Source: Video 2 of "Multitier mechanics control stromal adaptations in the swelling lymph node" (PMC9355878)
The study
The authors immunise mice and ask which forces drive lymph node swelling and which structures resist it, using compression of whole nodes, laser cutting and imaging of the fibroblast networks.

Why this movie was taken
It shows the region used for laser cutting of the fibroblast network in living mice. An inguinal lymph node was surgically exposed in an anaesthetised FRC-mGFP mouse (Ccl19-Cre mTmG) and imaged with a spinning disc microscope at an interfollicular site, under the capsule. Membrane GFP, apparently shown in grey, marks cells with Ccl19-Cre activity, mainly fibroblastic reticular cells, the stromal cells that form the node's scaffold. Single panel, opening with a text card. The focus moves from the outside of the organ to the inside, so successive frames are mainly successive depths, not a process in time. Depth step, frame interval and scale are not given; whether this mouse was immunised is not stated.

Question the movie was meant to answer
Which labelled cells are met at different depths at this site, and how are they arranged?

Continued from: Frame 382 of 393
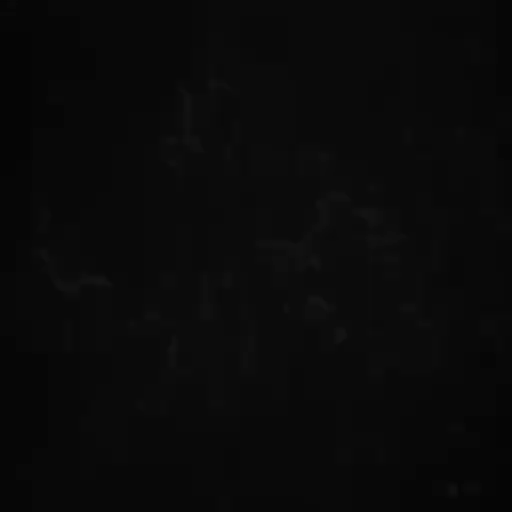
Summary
The lymph node's mGFP-positive stroma changes form with depth, from flat sheets to a branching scaffold around unlabelled cells. In other work, this scaffold guides lymphocytes and contracts, and its cut strands recoil (PMC9355877), so it could help resist swelling. Tissue first shows at frame 121, after the text card. Broad, tapering sheets, which the authors call lymphatic endothelial cells, are held to frame 161 and have left focus by 192. Slender, roughly parallel profiles appear among them from about 170 and then form a sparse layer. From about 221 a dense lattice appears, captioned marginal reticular cells from about 240. It reaches the sides first and the centre only at about 301–313, so the layer is probably tilted or dips. At 337, in one large step, longer strands around wider spaces replace it, captioned T zone reticular cells. The movie fades out from 378. These changes follow focus; I saw no cell move or remodel, and held planes cannot show that cells are still. Tension was not tested.

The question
Partly answered. The order is clear: flat endothelial sheets outermost (frames 121–168), a dense marginal reticular lattice with small rounded gaps (about 221–322, captioned from about 240), then a more open T zone FRC mesh with longer strands and wider gaps (337–379). Lattice and mesh look connected, though many joins are unresolved. The identities rest on the authors' captions, position and shape, because mGFP reports only Ccl19-Cre history. The boundary between marginal cells and deeper FRCs is not sharp, as different areas reach it at different frames. The tissue also changes unevenly, with large jumps at 229, 261 and 337 where depth may have been skipped. Without a depth scale or a capsule marker, layer thickness and distance below the capsule cannot be given.

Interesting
1. The sheets captioned lymphatic endothelium carry mGFP (frames 121–168). In another Ccl19-Cre reporter cross, about 90% of node FRCs but fewer than 15% of endothelial cells were labelled (PMC6657915). The sheets may therefore be a labelled minority of the endothelium, or some may be capsular fibroblasts. The label is clear; its cause is uncertain. Co-staining for LYVE1, PROX1 and PDPN, with Ccl19 transcript detection, would test this.

2. A sparse layer separates the sheets from the marginal lattice (frames 192–208). It could be sinus lumen, which would make the sheets its ceiling, or capsule, placing them in a lymphatic on or within it. The parallel profiles within it lean toward capsule. I am confident of the gap, not its identity. Lymph-borne tracer and second-harmonic imaging of collagen would distinguish these.

3. Some spaces are rounded within hazy membrane, while others are angular with bright walls meeting at corners (frame 313). Angular walls may be FRC processes under tension, or simply a different section through packed cells. Confidence is low. Cutting both kinds of wall and comparing recoil, with and without myosin inhibition, would test it.

